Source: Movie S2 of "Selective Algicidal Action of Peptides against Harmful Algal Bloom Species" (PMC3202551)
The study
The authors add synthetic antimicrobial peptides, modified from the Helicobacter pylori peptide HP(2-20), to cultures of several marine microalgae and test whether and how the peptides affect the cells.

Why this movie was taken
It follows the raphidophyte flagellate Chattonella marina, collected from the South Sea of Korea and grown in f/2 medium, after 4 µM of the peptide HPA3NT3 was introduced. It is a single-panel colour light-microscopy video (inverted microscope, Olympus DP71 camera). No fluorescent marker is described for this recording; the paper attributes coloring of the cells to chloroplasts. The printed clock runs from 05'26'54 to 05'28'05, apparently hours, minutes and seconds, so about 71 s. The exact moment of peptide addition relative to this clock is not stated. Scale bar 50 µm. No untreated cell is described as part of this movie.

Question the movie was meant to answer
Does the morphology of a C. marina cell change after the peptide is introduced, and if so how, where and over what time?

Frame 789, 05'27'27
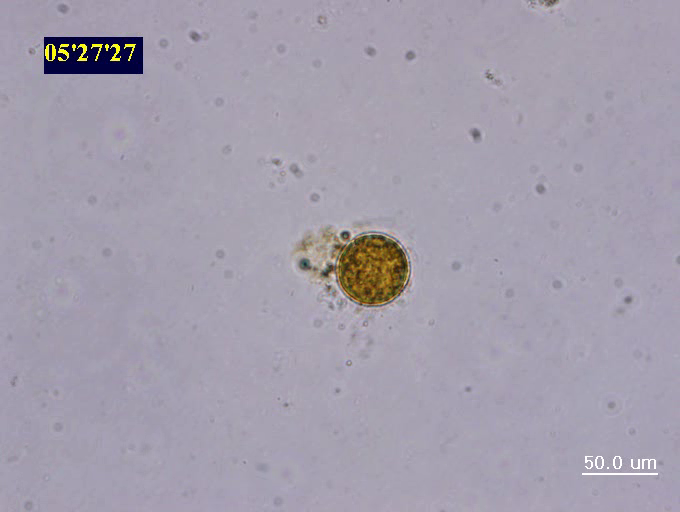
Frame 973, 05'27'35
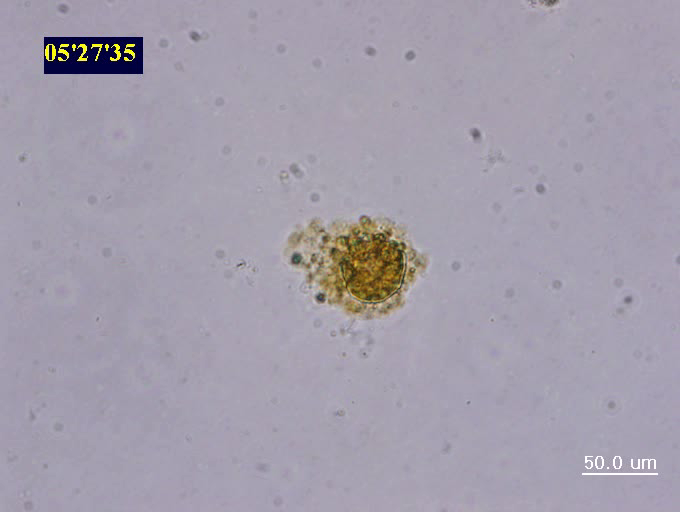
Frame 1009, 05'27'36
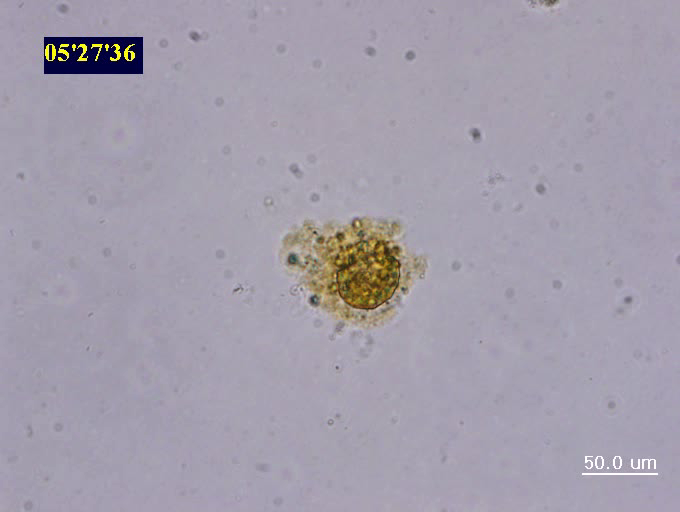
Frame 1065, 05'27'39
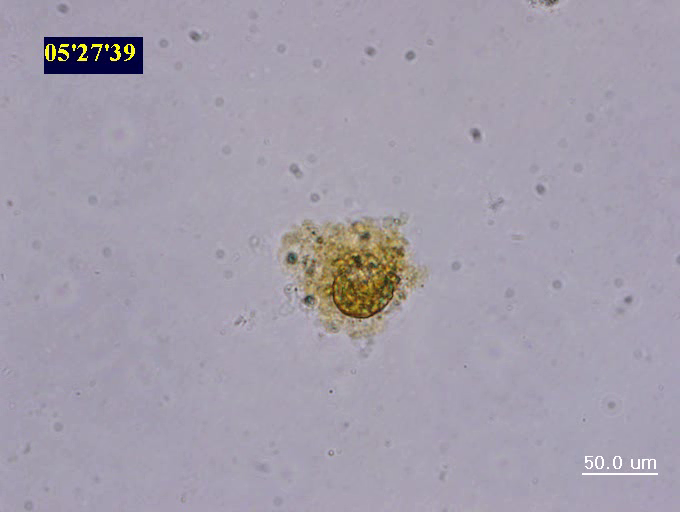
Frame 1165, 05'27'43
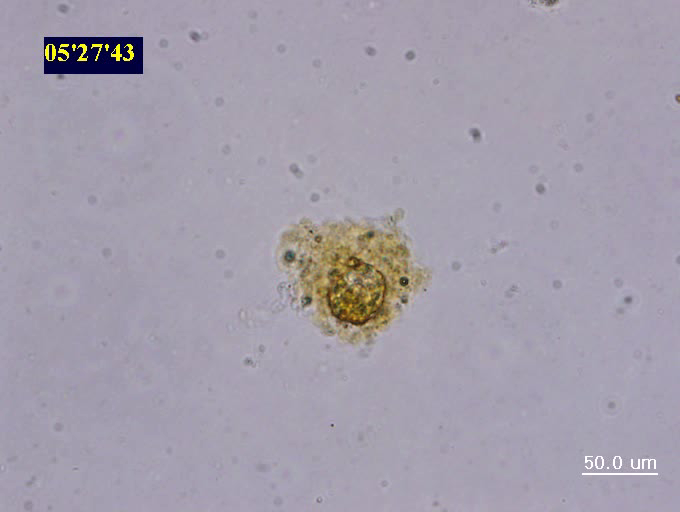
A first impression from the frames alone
After a ~25 s pause, distant parts of the surface fail almost together instead of the first tear unzipping. Seen: the outline is smooth at 05'27'29. At 05'27'31 it is beaded at two well-separated patches, and by 05'27'33 beads stud most of the circumference, while the original breach shows no obvious renewed outflow. Half the circumference of a 47 µm sphere is about 74 µm, so a travelling signal would have to cover tens of µm per second. Inference: this looks like a cell-wide threshold or a fast signal, such as a calcium or depolarisation wave, cortical contraction or mass exocytosis. Peptide attacking independent spots at random would less readily give this timing. A uniformly weakened shell under one common tension could also do it without any signal. The background does not predict a long latency followed by synchronous failure.

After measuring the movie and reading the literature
A dying alga's surface fails patch by patch
In the one peptide-treated Chattonella cell filmed, the first tear goes quiet for about 23 seconds, then the surface begins to fail at a new spot on top and other patches follow over about two seconds rather than all at once.

Tests that came out against stronger claims come first. The first reader's claim that distant parts fail almost together fails at full frame rate. My own stronger reading, a single front sweeping the cell, is also not established: its fit is marginal against smooth random maps, separate start points are as many as or more than chance gives, and some lie away from the region already failing. A cell-wide signal cannot be tested without dyes, inhibitors or more cells. Everything about the two-stage sequence rests on 1 of 1 cell.

What is seen is this. The cell first bursts locally on its left side at frames 175-184. By about 280-310 outflow has stopped and the body is round and smooth again. It stays so for about 23 s with a radius constant to about 1%. Whether the hole resealed or was merely plugged is unknown.

The second failure begins at the top of the rim at 835-838, beyond the old breach. A small bead appears beside the old breach at 856-862, so that region is not entirely silent. The lower-right patch, which looked simultaneous in stills, appears at 862-871, more than a second after the top. Right and lower-left margins follow at about 880-895. Ten to ninety per cent of the margin converts over 2.1 s. The failure does not unzip outward from the first tear.

The simplest account is staggered failure of a surface already weakened by peptide. Top-to-bottom order across the face suggests local spread, while detached starts and a late right margin suggest independent patches. Both remain open. Neither needs a calcium wave or contraction, and no shrinkage precedes the beads. The beads are probably peripheral chloroplasts, which lie in a ring under the surface in Fig. S1, but this is inference.

In Movie S1, with a different peptide, 2 of 2 closely viewed cells bead over within about 0.6-1.5 s. The two-stage pause is not seen there, and order within cells cannot be resolved.

The authors already show the core sequence. Fig. 2 marks the local release, the top site at 35.2 s and five sites at 37.7 s, and the text says lysis was ongoing in several parts. The nearest outside result opened is complement-attacked E. coli, where pores are tolerated before defects propagate. What remains is the timing of one cell: a small refinement of a published sequence.

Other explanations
1. One front spreading from the top over the whole cell (about 12%). For: change at top, then across the face, then lower right. Against: marginal fit, detached starts, right margin fails after the more distant lower right.

2. Active fast signal: calcium or depolarisation wave, contraction, mass exocytosis (about 8%). For: onset over seconds. Against: no single front established; radius 35.6 px before and 35.3-35.7 px at 838-850 gives contraction no support. No dye or inhibitor, so not excluded.

3. Whole-cell swelling to bursting just before the second failure (about 3%). Against: radius flat to about 1% for about 20 s. Tension could rise without visible strain.

4. Artefact of drift, focus or codec (about 2% for the failure itself). Against: unmistakable beads and fixed background. Codec pulses and the 1 px shift do blur individual onsets, and widefield light cannot separate surface failure from contents moving on the face.

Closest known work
Nearest: PMC3202551 (source, opened). Same cell; Fig. 2 shows one local breach, then a top site, then many sites. Left as new: only the 23 s quiet interval at constant radius and the patch order over 2.1 s, in one cell.

PMC11612287 (opened at passages): complement pores on E. coli are tolerated, then outer-membrane defects propagate before the inner membrane fails. Same idea of delayed failure after pore damage; differs in organism, pore former, scale and time (tens of minutes).

PMC9748430 (opened at passages): surfactin lyses the raphidophyte Heterosigma; no onset map in the passage returned.

PMC6943571 (opened at passages): questiomycins kill Chattonella antiqua, scored over days.

PMC9040846 (abstract only): rupture kinetics of giant vesicles under tension. PMC7895973 (abstract opening only) and PMC6802926 (abstract only): membrane repair; the latter gives an initial response of 10-45 s. Leads, not tests.

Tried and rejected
- Single front from the top: marginal against smooth random maps; start-point counts equal to or above random; detached starts located. My earlier 'spreads' headline is withdrawn.
- Spread from the old breach: rejected, apart from one small bead beside it.
- Margin-only angle-time map: biased at 0-36 degrees by a 1 px shift; checked by eye.
- First breach as positive control: found at the right place and time; later onsets elsewhere are cell movement with the centre held fixed.
- Swelling before failure: not seen.
- Onset order in S1: resolution and compression too poor.
- Not possible here: repeat cells with HPA3NT3, untreated control, calcium, voltage or membrane dye, inhibitors.

